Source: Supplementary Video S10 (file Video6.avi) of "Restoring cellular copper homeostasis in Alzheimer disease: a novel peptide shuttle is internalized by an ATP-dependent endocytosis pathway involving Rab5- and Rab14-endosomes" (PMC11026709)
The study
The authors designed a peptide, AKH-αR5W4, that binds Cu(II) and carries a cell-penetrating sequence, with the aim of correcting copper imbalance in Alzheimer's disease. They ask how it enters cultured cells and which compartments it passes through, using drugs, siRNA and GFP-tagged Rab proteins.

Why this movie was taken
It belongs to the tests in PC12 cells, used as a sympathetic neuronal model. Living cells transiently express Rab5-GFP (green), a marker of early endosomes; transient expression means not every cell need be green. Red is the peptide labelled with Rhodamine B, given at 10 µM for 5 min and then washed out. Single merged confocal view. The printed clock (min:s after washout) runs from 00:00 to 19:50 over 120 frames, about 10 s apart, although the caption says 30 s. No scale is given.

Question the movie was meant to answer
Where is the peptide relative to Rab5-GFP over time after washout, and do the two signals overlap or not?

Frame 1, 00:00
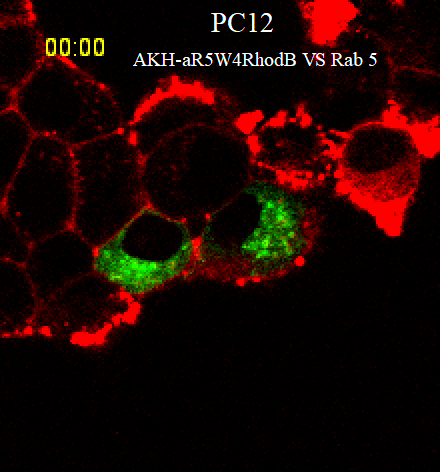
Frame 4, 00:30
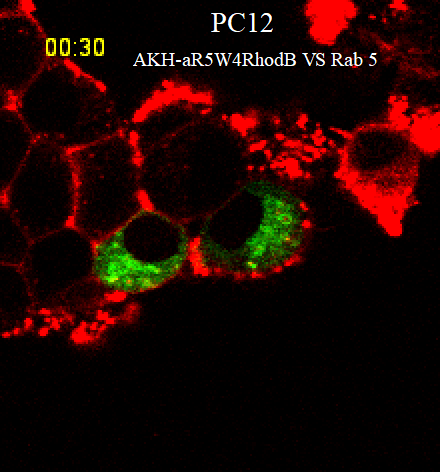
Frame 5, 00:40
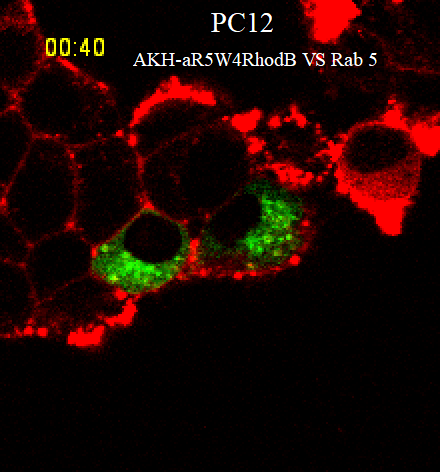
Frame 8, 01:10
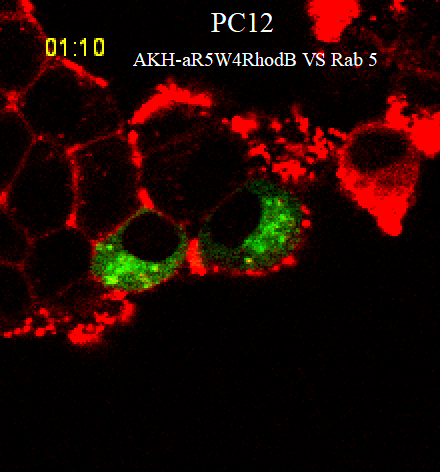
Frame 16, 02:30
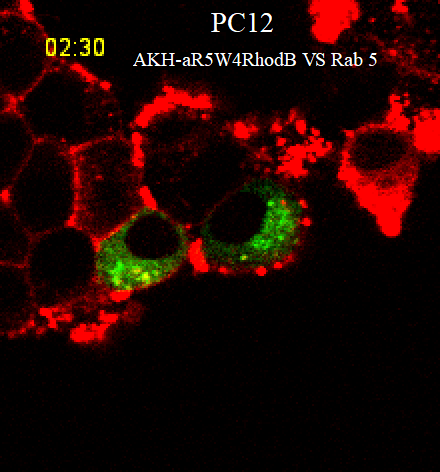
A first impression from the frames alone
Peptide keeps filling one cell after washout, as a slow front from the pointed pole toward the nucleus. Seen: at 00:00 the pointed pole is saturated and signal grades down toward the nucleus. The saturated zone then extends toward the nucleus over about 10 min until most of the cytoplasm clips, while neighbours stay mostly dark inside. Known: a small free peptide would equalise across one cell in seconds. Inference: the slow spread suggests strong cytoplasmic or membrane binding, with binding sites filling in order, or continuing local entry at that pole from surface-bound peptide. The largest attached surface mass lies on the opposite side, so the gradient does not simply point away from it. A thicker pole or slow vertical drift could imitate part of this.

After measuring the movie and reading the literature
One cell keeps filling with peptide after washout
In one cell in one movie, already loaded with peptide, red signal kept rising after washout, but it did not advance as a single front from the pointed end to the nucleus, and whether the cell was alive is untested.

What could not be tested comes first: there is no viability dye, z-stack, bleaching or surface wash, and most of the cell is clipped. The cause is therefore inferred, and everything here concerns 1 cell in 1 movie. A pole-to-nucleus front appears in 0 of 5 other movies opened.

The question is whether a PC12 cell already full of peptide at the start goes on filling after washout as a wave from its pointed pole to its nucleus.

The brightening is seen. The clipped share of the lower body rises from 0.41 to 0.73 by frame 71, though not steadily and with lower values later. Perinuclear boxes climb from 122-163 to about 250, while cell-free background falls from 3.2 to 1.7. Some neighbours brighten too, to much lower levels.

A single wave is not supported. In the first 2.5 minutes signal rises beside the clipped pole, but it falls in part of the perinuclear cytoplasm and rises in a band nearer the nucleus. This could be local spread, cell movement or refocusing. From 2.5 to about 6 minutes the gain is larger near the nucleus (x1.43) than further out; over 6 to 9 minutes it is x1.22-1.27 at 18-36 px. The rim around the nucleus brightens before mid-cytoplasm, and the final jump of the boundary is a patch filling. A gradient that brightens everywhere pushes a clipping boundary inward without anything travelling.

Later, nuclear signal rises from 18 to 123 and the cell and nuclear outlines shrink. This fits damage, but stray light and z-drift could contribute, and one of four control outlines shrank as well.

In the Rab14 movie one cell fills diffusely after washout with no resolved front. Rab7 and NaN3 are unscorable; Rab4 and untreated cells show none by eye in four frames.

The paper prints this cell in Figure S4 without comment, plots rising PC12 intensity in S3, and says membrane-bound peptide resists washing and would continue to enter. PMC8639150 describes strongly diffuse cells beside vesicle-only ones for another peptide.

My reading, about 50%: continued entry from stuck peptide into a compromised cell. Focus or shape change is about 28%, polar entry with ordered filling in a living cell about 15%. What is left as new is single-cell detail only.

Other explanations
1. Slow focus drift, cell movement or shape change, about 28%. For: early perinuclear dimming beside pole-side gain; left-field mean rose within the first 19 frames; a left neighbour brightened transiently; in-plane drift reached about 6 px; tip row 240 to 232, lower body -24%, one control nucleus shrank. Against: whole-frame in-plane drift was near zero at frames 21 and 41, though the green-cell crop had moved 1.7 px at 41; other outlines were stable. One plane cannot exclude it.
2. Ordered filling of binding sites, or entry at the pole of a living cell (first reader), about 15%, 1 cell. For: early pole-side gain. Against: perinuclear gain in the same window and larger perinuclear gain in frames 16-36, rim fills before mid-cytoplasm, source zone clipped from frame 1.
3. Release from endocytic vesicles, about 4%. Against: signal is diffuse at frame 1 and far above neighbours.
4. Relief of quenching with constant peptide, about 3%; untested.
A display-wide gain change is unlikely: background falls.

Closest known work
Nearest: PMC11026709 (source; opened): same cell printed in Fig. S4, continued uptake after washout stated and plotted for the population. Left as new: only the single-cell detail, uneven early change and later rise in nuclear signal, in 1 cell.
PMC8639150 (opened): a TAT-derived peptide gives vesicle-only cells and weak or strong diffuse cells, attributed to direct translocation, with death followed by propidium iodide. Same: strongly diffuse cells beside vesicle-only ones. Differs: other peptide and cells; after washing, its endosome-only cells showed no cytosolic rise.
PMC11292251 (not opened, search listing): rhodamine-R9 enters E. coli strongly after membrane damage; bacteria.
PMC5490399 (not opened, search listing): octaarginine translocation by in-cell NMR; images not compared.
Searches for localised entry zones found no matching live-cell paper in this collection; reports elsewhere are from memory, untested.

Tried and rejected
Near-duplicate consecutive frames: none. Display-wide gain change: background falls. Half-level nuclear area was biased by clipping; repeated by steepest edge with 4 control outlines, one of which also shrank. Green nuclear centre values were zero, no focus information. A left neighbour's transient left-sided brightening at frames 16-26, gone by 44 (box 5.7, 37, 21 at frames 1, 21, 31), warns that movement or focus can mimic filling. Its green neighbour's nuclear box also rose in red, 5 to 42, perhaps because the nucleus moved or shrank. NaN3 cannot test energy dependence: smooth black patches inside its bright cell look like a display fault. In my first draft I said cytoplasm nearer the nucleus did not change early; checks show it partly fell and partly rose, so that is withdrawn. A check failed on a missing module, rerun as a check.

